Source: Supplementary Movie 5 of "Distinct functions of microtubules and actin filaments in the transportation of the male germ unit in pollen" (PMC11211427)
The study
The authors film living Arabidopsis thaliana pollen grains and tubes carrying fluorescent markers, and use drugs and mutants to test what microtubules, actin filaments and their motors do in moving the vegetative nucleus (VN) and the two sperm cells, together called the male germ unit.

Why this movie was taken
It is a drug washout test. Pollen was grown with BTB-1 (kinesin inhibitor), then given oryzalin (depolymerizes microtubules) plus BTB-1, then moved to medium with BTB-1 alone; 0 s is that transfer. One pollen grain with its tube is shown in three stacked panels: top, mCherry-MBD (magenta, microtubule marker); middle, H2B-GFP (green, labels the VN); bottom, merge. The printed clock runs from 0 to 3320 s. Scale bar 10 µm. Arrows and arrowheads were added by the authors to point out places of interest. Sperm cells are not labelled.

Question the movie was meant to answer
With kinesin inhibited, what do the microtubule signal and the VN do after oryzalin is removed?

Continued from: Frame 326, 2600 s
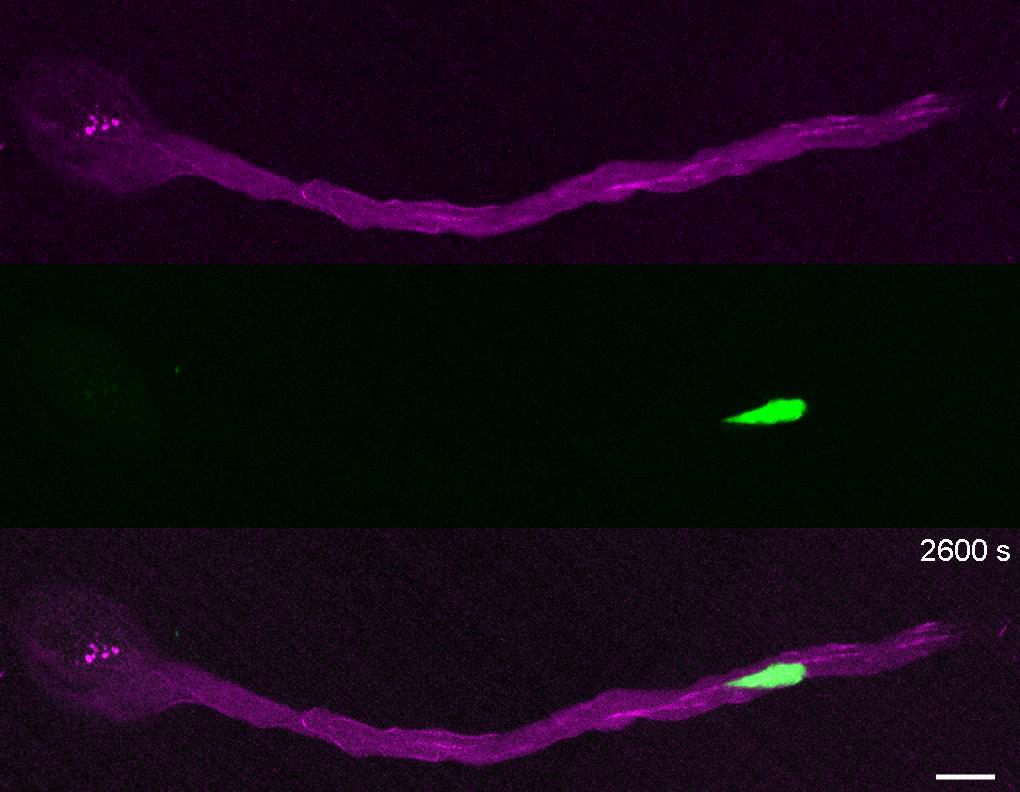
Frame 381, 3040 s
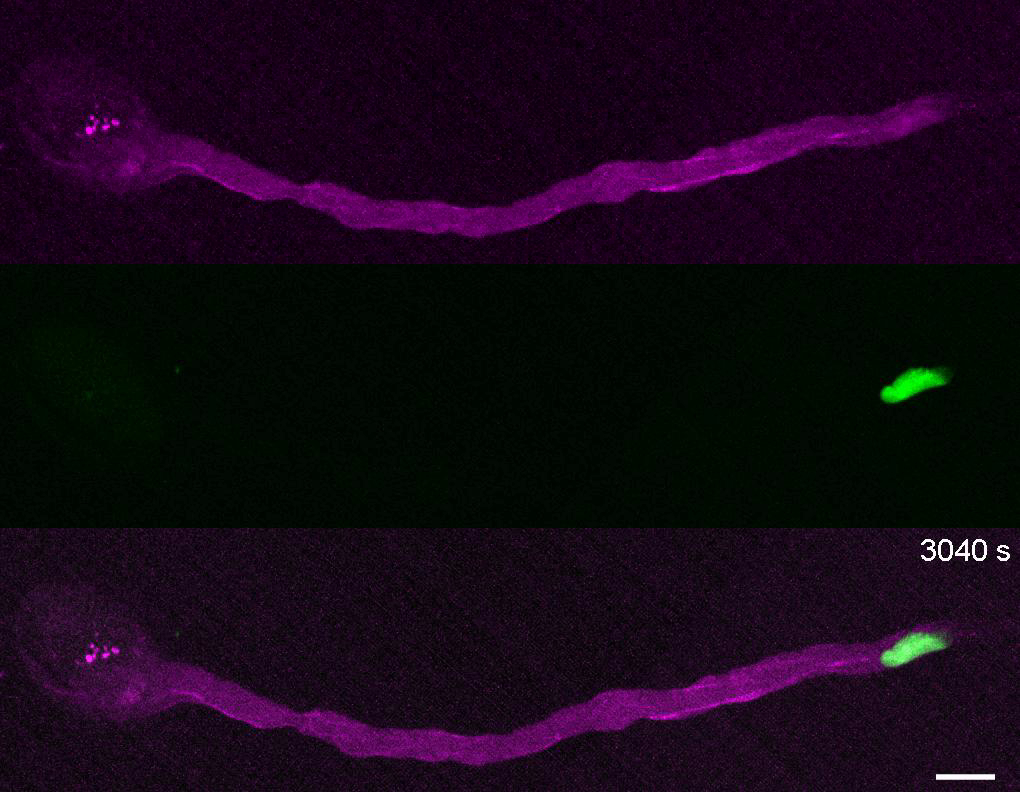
The VN now moves tipward as a compact body, about 25 µm in 440 s, rather than by throwing out long threads. At 2640 s its front frays into short tipward fingers, hinting at traction at several points, then rounds up by 2720 s. It next elongates modestly to about 16 µm, and its front moves fastest between 2720 and 2800 s (about 0.14 µm/s), well below the earlier surges. Less stretching suggests that pulling and resistance are now better matched along its length.

The VN slows after 2880 s, while its rear keeps closing up. It may be nearing its normal subapical position, but its front blurs where the tube leaves focus, so arrest is uncertain and tip growth still cannot be judged. Far behind, a rounded mCherry-MBD patch lies in the grain near the tube mouth from about 2760 s; it may be the body that the VN left at the tube base.

Distal mCherry-MBD bundles fade by 3040 s, while longitudinal strands persist behind the VN and at the tube base. Microtubules may be reorganizing, or the focus shifting. Directed movement despite BTB-1 persists; its motor remains unidentified.

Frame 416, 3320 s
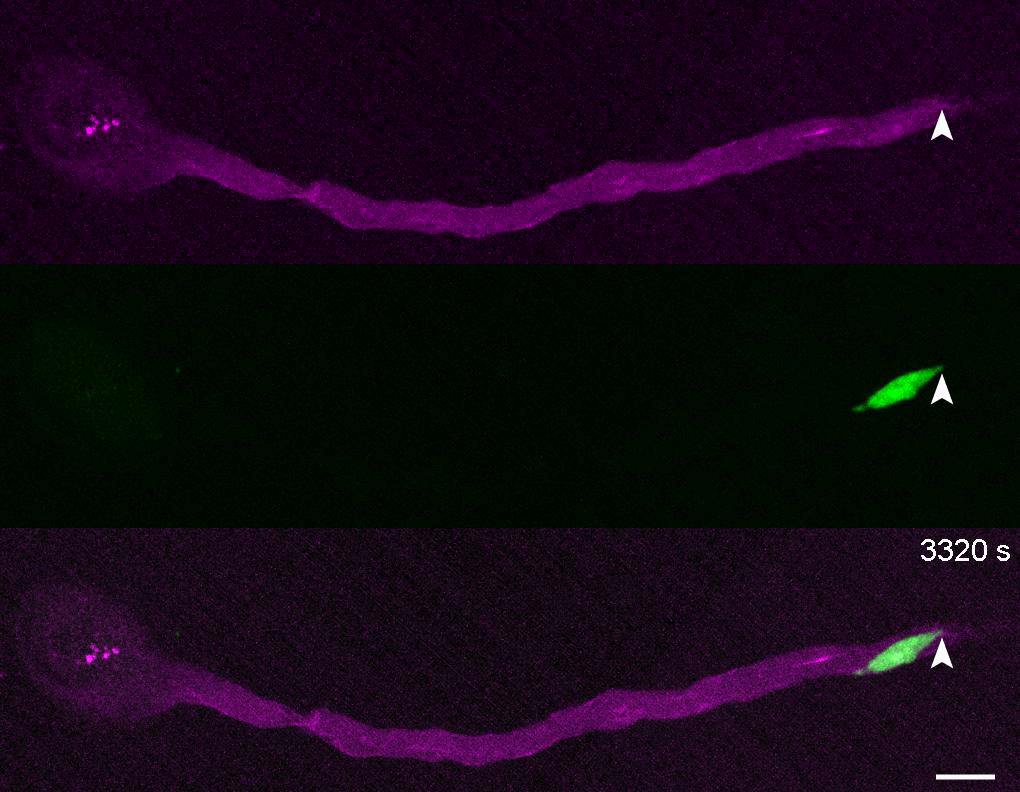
The VN stops making net tipward progress and shuttles within the distal tube, so the compact travel I described at 3040 s was not sustained. After a slight advance at 3080 s, its body slips about 10 µm back toward the grain by 3200 s, rounds up to some 9 µm at 3240 s, then regains more than half that ground and ends as a 16 µm spindle tapered at both ends. Its front still throws out fine tipward threads at 3160 and 3200 s while the body retreats, so forward traction probably persists but is locally outweighed by return streaming or rearward pulling.

mCherry-MBD marks short, bright bundles just behind the VN from 3080 s, dwindling to one fragment by 3320 s as shank strands also fade. Remodelling or focus could explain this.

Overall, microtubules recover and the VN travels the tube despite BTB-1. Lasting entry came only after the array had rebuilt, which fits a microtubule contribution independent of BTB-1-sensitive kinesin. But the 320 s entry, before any lasting array, shows that the VN can also be driven briefly into the tube without resolved strands there, and one grain without labelled actin cannot establish causation or identify the motor.

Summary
The pollen vegetative cell grows a tube and moves its nucleus (VN) along it as cargo, normally together with the sperm cells, which are unlabelled here. At 0 s mCherry-MBD is mostly diffuse, consistent with depolymerized microtubules, and the VN sits in the grain although the tube is already about 40 µm long. Short strands return by 40 s but do not last. At 320 s the VN makes a brief, reversed entry about 15 µm into the tube, before any lasting array. Durable subapical bundles form from about 560-640 s. Strands at the tube base appear at 720-920 s, fade, return from about 1520 s and are clearest at 1840-2000 s. Meanwhile the tube elongates and the VN wanders in the grain, sending out and withdrawing threads.

After 1960 s the VN surges into the tube. It stretches to about 95 µm by 2280 s, shifts its contents forward by 2400 s, and shortens to 15 µm by 2600 s. It then travels as a compact body until about 3040 s and finally shuttles in the distal tube until 3320 s. The VN moves faster than the tube grows, so it is actively transported, probably by actomyosin, microtubule-based motors that escape BTB-1, or both.

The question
With BTB-1 present throughout, the microtubule signal recovers after oryzalin removal, and the VN, after a long delay, enters the tube and reaches its distal part. The movie shows this sequence clearly: compare 0 and 1320 s for microtubule recovery with the VN still in the grain, 2040 s for entry, and 2600 and 3320 s for the distal position. In the companion washout without BTB-1, microtubules also return first behind the tip and the VN also travels down the tube late, mostly after about 3360 s, so this grain shows no extra delay.

It only partly answers what causes the movement. The order of events fits microtubules supporting lasting VN transport without BTB-1-sensitive kinesin, but the 320 s entry shows that something can drive the VN in briefly without resolved strands at the base. This is one grain, with no matching tube kept in oryzalin, no actin marker and no check that BTB-1 was still effective. Late mCherry-MBD fading may reflect remodelling, bleaching or focus.

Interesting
1. The VN stretches to about 95 µm, then shortens about sixfold while its H2B-GFP bulk keeps moving forward; in the companion tube without BTB-1 it reached only about 40 µm. This suggests a very compliant envelope pulled at several points. The stretching is certain; the mechanics, and any link to BTB-1, are not. Nuclear-envelope and actin markers, with envelope-linker (WIT/WIP) mutants and many grains, would test it.

2. VN threads or body enter the tube when strands reach its base (920 s and after 1840 s), and entry lasts only the second time. Tracks at the entrance may help the VN hold its gains. I have low confidence, since it also entered at 320 and 1240 s with a diffuse base. Locally ablating microtubules at the base, across many grains, would test it.

3. A mobile mCherry-MBD body accompanies the VN at 160-360 s, follows it to the tube base by 2080 and 2360 s, then is left behind with a faint H2B-GFP spot at 2400-2480 s. It may be the sperm cells in their microtubule cage (PMC7921805), so the stretched germ unit may have come apart; a shed VN fragment is the alternative. I have low to moderate confidence. A sperm-cell marker would decide.

4. The tube's labelled cytoplasm narrows about 22 µm from the grain, from about 5 µm wide at first to 2.5 µm by 3320 s, mostly after the VN passed. It could be a callose plug, though the first one usually forms about 50 µm from the grain (PMC8062503), or vacuole expansion or local injury. I have low confidence. Aniline blue staining and a tonoplast marker would distinguish these.

